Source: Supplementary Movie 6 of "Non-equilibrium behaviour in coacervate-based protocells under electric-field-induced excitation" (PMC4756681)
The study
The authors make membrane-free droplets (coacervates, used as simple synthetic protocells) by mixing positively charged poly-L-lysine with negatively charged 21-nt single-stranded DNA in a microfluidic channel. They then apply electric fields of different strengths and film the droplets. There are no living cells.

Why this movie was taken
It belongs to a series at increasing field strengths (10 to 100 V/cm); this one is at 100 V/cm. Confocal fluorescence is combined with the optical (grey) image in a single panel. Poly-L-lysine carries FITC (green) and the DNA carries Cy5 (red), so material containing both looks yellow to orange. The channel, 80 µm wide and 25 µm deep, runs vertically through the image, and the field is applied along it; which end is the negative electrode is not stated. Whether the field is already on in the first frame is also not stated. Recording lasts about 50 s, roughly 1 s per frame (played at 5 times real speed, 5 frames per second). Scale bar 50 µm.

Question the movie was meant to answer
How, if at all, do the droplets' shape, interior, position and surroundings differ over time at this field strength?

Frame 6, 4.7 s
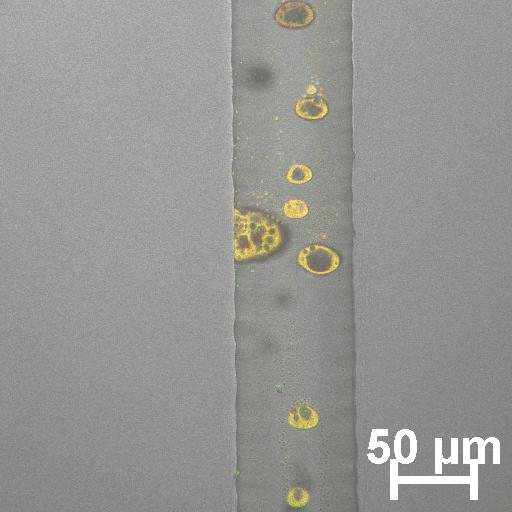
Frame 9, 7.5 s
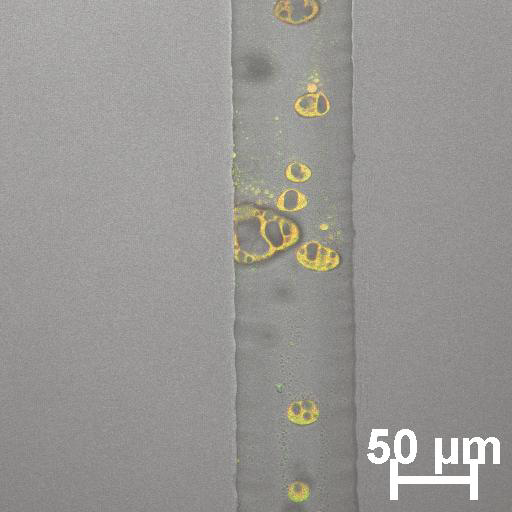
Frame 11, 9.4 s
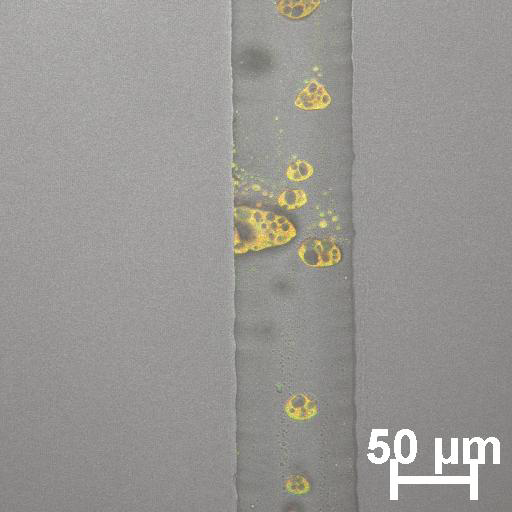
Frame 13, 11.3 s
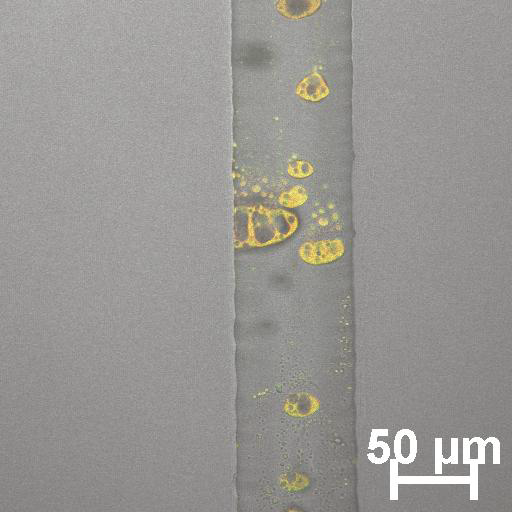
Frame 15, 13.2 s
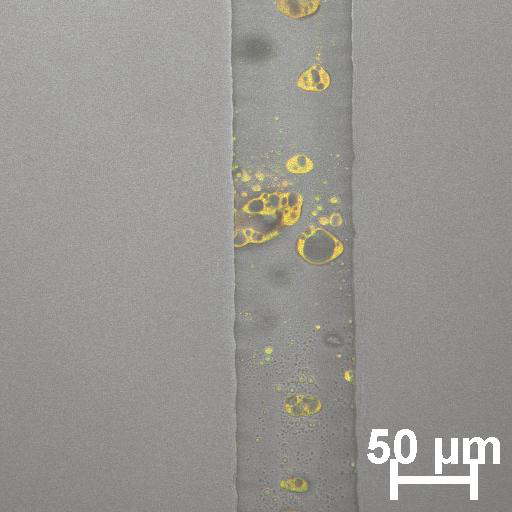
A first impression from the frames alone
Drift reversal travels up the channel and pulls the droplets apart. Seen: each body first drifts toward the same end, then turns back in sequence. The droplet near the opposite end turns at about 12-13 s, the largest free droplet at about 15-16 s, and the upper droplet and the out-of-focus dark droplet at about 20 s. That spacing gives a rough front speed of 25-35 µm/s (my estimate from the contact sheets). The speck front seen along the far wall from 11.3 s moves the same way at a broadly similar pace. After turning, the lowest droplet travels about 25 µm, the largest about 10 µm and the upper one only about 5 µm. The gap between upper and lowest droplets therefore grows by roughly 35 µm by 20 s. Established: in a channel of constant cross-section the mean incompressible flow cannot diverge along its length. Inference: droplet mobility, wall charge or local field must vary along the channel and over time, for example through an ion, pH or polymer front from one electrode, or wall coating that sets up recirculation cells. The out-of-focus droplet turning too suggests the reversal is not confined to one depth.

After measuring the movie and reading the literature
A travelling chemical front turns protocell droplets around
In the single film at the strongest field, droplets first drift toward the negative electrode, and six of nine free bodies then clearly turn back, each within about two seconds of a change in the surrounding liquid's glow that sweeps along the channel at about 29 micrometres per second; the cause is untested.

The droplets combine a positive polymer (green polylysine, PLL) and a negative one (red DNA). In this one movie at 100 V/cm they start drifting at 3.8 s toward the end that Fig. 2 marks negative. The first reader saw them turn back in sequence. Tracking confirms it for 6 of 9 free bodies; two edge-cut droplets turn slightly, one small droplet only stalls, and the wall-attached mass does not reverse. Fitted turns run from 11.9 s near the bottom to 19.9 s near the top, along a line of 27-30 µm/s. The order is imperfect: the largest droplet turns before one out-of-focus body below it. Stage drift is at most 0.3 px. The upper-lowest gap grows 33-37 µm by about 20 s.

A probable trigger, not noticed before, is visible in droplet-free pixels. A faint green haze appears with the field, as expected if PLL is released. It is then erased in a step seen in 19 of 19 bands, sweeping from the positive end at 28.9 µm/s (26.8-31.9); all six fitted turns fall -0.2 to +2.0 frames from it. Under a strict mask green falls and red rises slightly in 8 of 8 bands; a looser mask reverses the green change in one. New specks appear at the front. None of five lower-field movies shows reversal. At 50 and 70 V/cm, the two where haze was measured, there is no complete travelling step, although it weakens partly before field-off.

The coincidence is seen; the cause is untested. The reader's 'ion, pH or polymer front' is plausible. My preferred inference is that PLL-rich liquid gives way to PLL-poor, relatively DNA-richer liquid and droplet surfaces change sign. Bulk droplet colour hardly changes, which restricts this to the surface and weakens a strong acid front. Changed wall flow with recirculation remains a serious rival: specks advance quickly up one wall while floor droplets descend, and green ejecta switch to the positive side of the wall mass, against simple PLL electrophoresis.

The paper calls the motion unidirectional and describes 100 V/cm only as stretching and ejection. Supplementary Fig. 2d-f shows the ejecta switch without comment. The nearest paper opened, PMC11053090, already shows PLL coacervates changing charge sign with composition; what remains is sequential turning with a moving haze step. Repeats with swapped polarity, tracers and a pH dye would decide.

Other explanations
1. Wall-charge (electro-osmotic) change with recirculation, as the reader suggests: about 0.35, may act with the above. For: large, small and out-of-focus bodies and specks reverse; ejecta switch side; specks near the right wall advance rapidly up while floor droplets descend; mean flow in a constant channel cannot diverge. Against: PVP coating to suppress it; losing adsorbed PLL should make glass more negative and push fluid up. Untested: no tracers.
2. Acid front from the anode: about 0.12. For: right direction; FITC dims in acid (established knowledge). Against: droplet green/red nearly unchanged; red rises outside. Droplet brightness does fall in both colours by about 10-20% from start to end, not selectively in green. Buffered interiors not excluded.
3. Local field or conductivity change: alters speed, not sign, alone; vacuole cycling continues behind the front.
4. Pressure flow, polarity switch, stage or focus drift: <0.03; would move all bodies together; registration <=0.3 px.
5. Pull from the wall mass: <0.03; bodies on both sides of it turn downward.

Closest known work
Nearest: PMC11053090 (opened by passages): PLL coacervates whose surface-charge sign changes with mixing ratio, or with added ATP. Same: sign set by excess polymer. Left as new: sequential turning in place along a channel, coincident with a moving haze step (one movie).
PMC4756681 (source, opened): same movie; PLL release and drift to the negative electrode, no reversal or front.
PMC13616953 (opened by passages): direction depends on composition; ATP droplets first leave the anode, then return, forming a fixed front about 30 µm away; attributed to droplet repulsion. Differs: stationary, beside an electrode.
PMC9372540 (opened by passages): PDDA-ATP droplets follow a DC field; no reversal in passages read.
PMC8467362 (opened by passages): electro-osmotic displacement fronts between unlike fluids; no coacervates.
PMC9494749 (not opened; abstract opening only): theory of phoretic mobility reversal.

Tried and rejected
Stage drift: rejected (<=0.3 px). Simultaneous turning: rejected (earliest and latest intervals far apart). Haze as lamp or display change: outside-channel value flat at -1.9 to -2.0. Haze loss as field-off: step at 10-20 s, motion and vacuoles go on to about 30 s. Speck contamination: strict mask keeps green loss and a smaller red rise, 8 of 8 bands; blur not excluded.
Against the reading: bulk droplet colour does not flip; looser mask gives green rise in 1 of 8 bands; 70 V/cm haze declines partly during the field (e.g. green 3.35->2.83 at y 312, 3.98->3.42 at y 468) and an early drop at y 288, so a weak partial loss also exists without reversal; the step-fit was run only on the main movie, controls were judged by map and band means; haze not measured at 10-40 V/cm. Gray-level front unusable because moving shadows dominate.

